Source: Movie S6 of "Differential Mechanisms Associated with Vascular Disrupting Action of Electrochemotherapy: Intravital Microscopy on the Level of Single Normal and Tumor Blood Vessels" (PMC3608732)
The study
The authors grow human HT-29 colon carcinoma tumors in a dorsal skin window chamber in living, anaesthetised SCID mice and use intravital fluorescence microscopy to follow how tumor vessels and surrounding normal vessels respond to electric pulses alone (electropermeabilization, EP) or pulses combined with bleomycin (electrochemotherapy).

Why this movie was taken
It is the low-magnification (20×) view of vessels surrounding the tumor, in a mouse given EP without drug: 8 square-wave pulses, 1300 V/cm, 100 µs, 1 Hz, from plate electrodes on the skin opposite the window, spanning the tumor and about 1–2 mm of nearby normal tissue. A 70-kDa fluorescein-labeled dextran was injected behind the eye 1 min after EP; bright signal shows where the dextran is, whether inside vessels or in tissue. Single greyscale panel; the clock printed in the frames (1 to 30 min) is time relative to EP. Scale bar 2 mm. The tumor and electrode positions are not marked in the frames.

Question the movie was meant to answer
Where does the dextran appear in the window after EP, and how does its distribution change over time?

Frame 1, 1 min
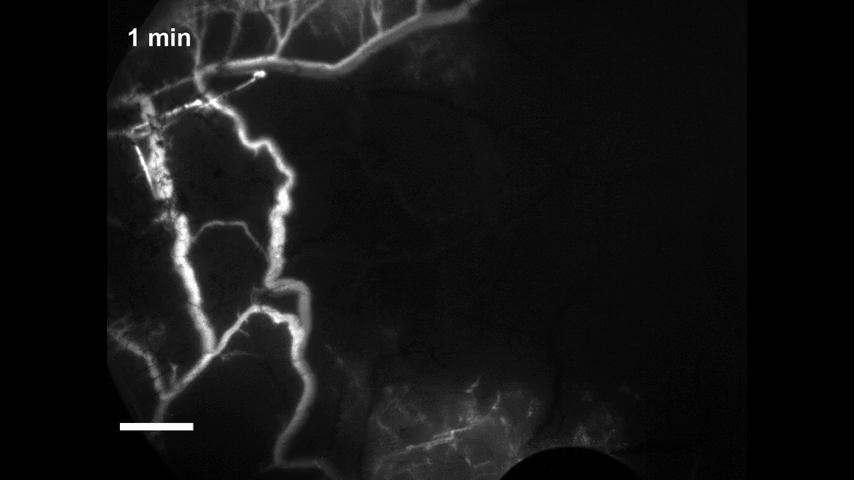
The system is the skin microcirculation around a human colon tumor. Arterioles, whose smooth muscle sets flow, feed capillaries, and venules drain them. In healthy skin, the endothelial lining keeps most 70-kDa dextran in the plasma for an hour or so (PMC4368817), so the tracer reports both perfusion (which vessels receive labeled blood) and barrier function (whether it escapes into tissue). The pulses could disturb either: in mouse skin given a different pulse protocol, EP constricted arterioles and, less strongly, venules at once, slowed vessel filling for about 10 min and made vessels leaky (PMC3464392).

About a minute after the pulses, with dextran just injected, perfusion is strikingly uneven. Labeled blood fills a network of large, branching vessels along one side of the window, plus fine vessels in a separate hazy patch near its edge, while most of the remaining tissue, including the close-up region, has almost no signal. Faint dark vessel outlines there suggest that vessels are present but carry little labeled plasma. That region is probably where the pulses shut down flow, although tracer still in transit could look the same.

One large trunk is bright along the flank where its branches join and dimmer along the other. It is probably a vein in which labeled and poorly labeled blood run side by side, though an artery lying against a vein could look alike. Most filled trunks keep clear borders against dark tissue, so dextran is still mainly intravascular; the ragged, patchy signal along another trunk could be uneven filling or early leakage.

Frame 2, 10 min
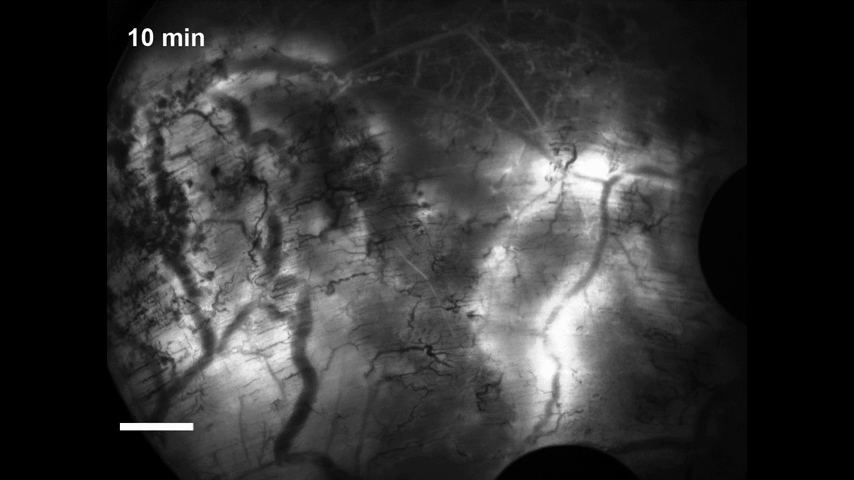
Between 1 and 10 min the endothelial barrier fails over much of the window, and 70-kDa dextran moves from plasma into the interstitium. Trunks that were filled with tracer are now dark silhouettes against bright tissue, and so are trunks on the formerly dark side. In the close-up region, intense halos flank a large branching vessel, pointing to leakage nearby. Tracer must have arrived here after the first frame, so the earlier darkness reflected delayed delivery, through transient constriction or slow transit, rather than lasting shutdown. Pulsed mouse skin elsewhere behaved similarly, refilling over about 10 min with leakage visible from about 6 min (PMC3464392).

Probably the pulses loosened endothelial junctions, and escaping plasma left blood rich in red cells, whose haemoglobin absorbs light and darkens the lumens; darkness alone does not prove that flow has stopped. Many fine, tortuous vessels are dark too, including in the patch that filled early, perhaps packed with slow-moving red cells. Dark blotches beside the trunk that earlier looked ragged could be small haemorrhages.

Leakage is uneven. Toward the upper margin, an angled, straight vessel and a net of fine, tortuous vessels, unlabeled in the first frame, now carry bright dextran against dim tissue, so flow has reached them while their walls still hold most of the tracer. The fine branches feeding or draining the early-filled trunk have meanwhile faded.

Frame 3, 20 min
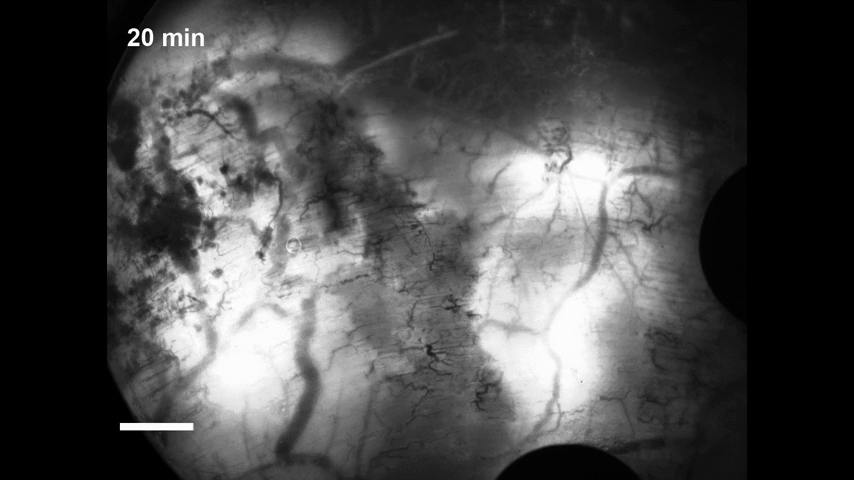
Dextran keeps leaking into the interstitium between 10 and 20 min, so enough labeled plasma still reaches these vessels to feed the leak, and the endothelial barrier has not visibly resealed. The separate halos on the two sides of the window have widened into broad pools, now largely saturated, so their spread is a safer guide than their brightness: strongly bright tissue has grown more than twofold in area. Trunks crossing the pools look fainter and partly veiled, probably because dextran-rich fluid lies around and over them rather than because they emptied.

The dark blotches along the ragged trunk have consolidated into a compact, irregular mass roughly 2 mm across that reaches beyond the vessel's course. Much of this ground was already dim and mottled at 10 min, and the tissue around it has brightened, so the filling-in is firmer than any outward growth. Haemorrhage remains the likeliest reading, with escaped red cells absorbing the light, although nothing here identifies them directly.

Leakage remains regional. A band between the pools stays darker, with its tortuous vessels still dark, yet its tissue has brightened by about a third, so some dextran is accumulating there too. Toward the upper margin, the fine bright vessels have faded, and one limb of the angled, straight vessel has lost its label while the other stays bright. Falling plasma dextran alone would dim both limbs, so flow has probably changed locally.

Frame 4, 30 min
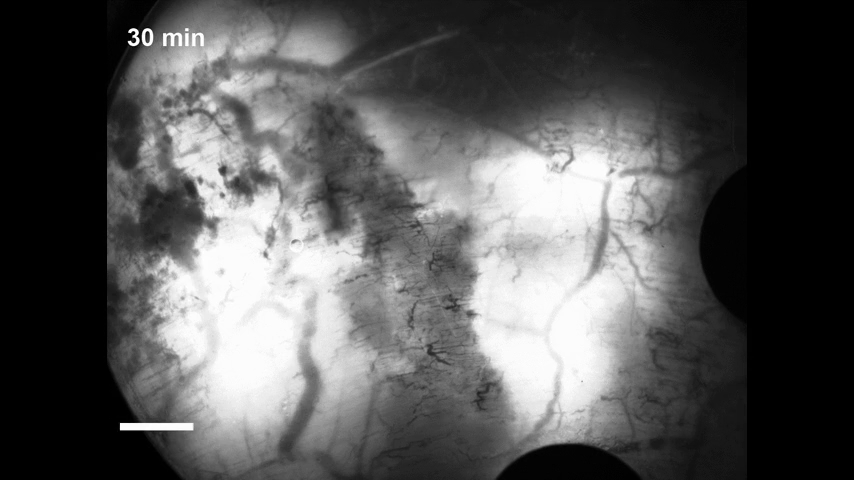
Dextran keeps accumulating in the interstitium 30 min after the pulses, so the barrier has not fully resealed. On the side with the long branching trunk, the two halos have merged across the greyer tissue between them, and the opposite pool has pushed up toward the dark masses. Most unsaturated tissue has brightened too, which favours continued leakage over mere redistribution. It gained less than in the previous 10 min, however, as partial resealing, falling plasma dextran or a shrinking gradient into the tissue would each produce. Diffusion should carry 70-kDa dextran only a fraction of a millimetre in 10 min, so the broader filling probably reflects leakage from many vessels, plus fluid flow through tissue, although rising brightness can exaggerate the spread.

The dark masses have stopped growing, and some edges look thinner. If they are haemorrhages, red-cell escape has probably slowed while dextran still leaks, or bright fluid now veils their margins.

The central band has brightened modestly again but narrowed only slightly, and its border with the pool beside the long trunk has barely moved. A fixed, sharp edge suggests a tissue barrier or light-absorbing tissue more than a front of spreading dextran. Poor delivery could contribute, although fine vessels at the band's lower end carried tracer at 1 min. Toward the upper margin, the remaining limb of the straight vessel stays bright against dim tissue, so a few vessels still keep labeled plasma inside.

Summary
Skin arterioles set flow into capillaries, venules drain them, and an endothelial lining normally keeps most 70-kDa dextran in plasma. The tracer therefore reports delivery first and barrier function second. At 1 min, labeled blood fills large branching vessels along one side and a few fine vessels near the lower edge, while most of the window is unlabeled. By 10 min, dextran has reached formerly dark tissue and escaped widely. Trunks now appear as silhouettes against brighter interstitium, probably because their red cells absorb light and labeled fluid surrounds them. Toward the upper margin, newly filled fine vessels still hold their tracer. Pulse-induced constriction followed by reperfusion could explain the early gap, as in other pulsed mouse skin, where slowed filling lasted about 10 min (PMC3464392); first-pass transit could contribute.

At 20 min the interstitial pools are wider, so some vessels are still delivering and leaking plasma, and dark blotches, possibly haemorrhage, have consolidated along one trunk. At 30 min the pools have merged or broadened further, while the masses have stopped enlarging. A central band and the upper margin remain comparatively dark. Accumulation continues but has slowed, so resealing is not complete; partial recovery cannot be told from falling plasma dextran.

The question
The dextran starts mainly inside a subset of vessels (1 min), lies widely in the interstitium by 10 min, and accumulates and spreads through 20 and 30 min, unevenly. The movie answers this clearly as a qualitative pattern: the 1 and 10 min frames show the change of compartment, and the later frames the accumulation. In the companion movie of an unpulsed mouse, most vessels across the window are filled 1 min after injection and stay bright, with overall tissue signal nearly flat to 30 min, which supports attributing both the delay and the leakage to EP. That comparison is one mouse each, and its clock starts at injection rather than at the pulses. Ten-minute gaps hide when leakage began and when delivery reached the unlabeled side. Saturation prevents measuring leak rate in the pools, and without visible electrode positions leakage cannot be mapped to the field.

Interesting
Irregular dark masses form where one trunk already looked ragged at 1 min and become compact by 20 min. They could mean local vessel rupture, a more severe injury than dextran leakage. Moderate confidence for haemorrhage, low for its growth, because brightening surroundings change the contrast; test with labeled red cells and histology, comparing pre-pulse images to exclude surgical damage.

The central band, roughly 3 mm wide, stays darker with sharp borders and dark, tortuous vessels, yet slowly brightens, and fine vessels at its lower end carried tracer at 1 min. Lasting absence of delivery is therefore unlikely there; light-absorbing tissue, a barrier to spreading fluid, or the tumor itself could explain it. A similar sharply bordered dark region appears in the companion movie with bleomycin. Low confidence; test with red-cell velocity imaging, depth-resolved microscopy and registration to tumor and electrodes.

Different upper-margin vessels behave differently. Fine branches joining the early-filled trunk fade by 10 min, and bright tissue then surrounds them by 20 to 30 min, so they do not mark a preserved barrier. Farther along the margin, fine vessels and an angled, straight vessel fill only between 1 and 10 min, amid tissue that stays dim; one limb of the straight vessel then loses its label by 20 min while the other stays bright to 30 min. That region may lie outside the strongest field, with flow still shifting. Low confidence; test with field modeling, fixed-exposure imaging and a second tracer injection.

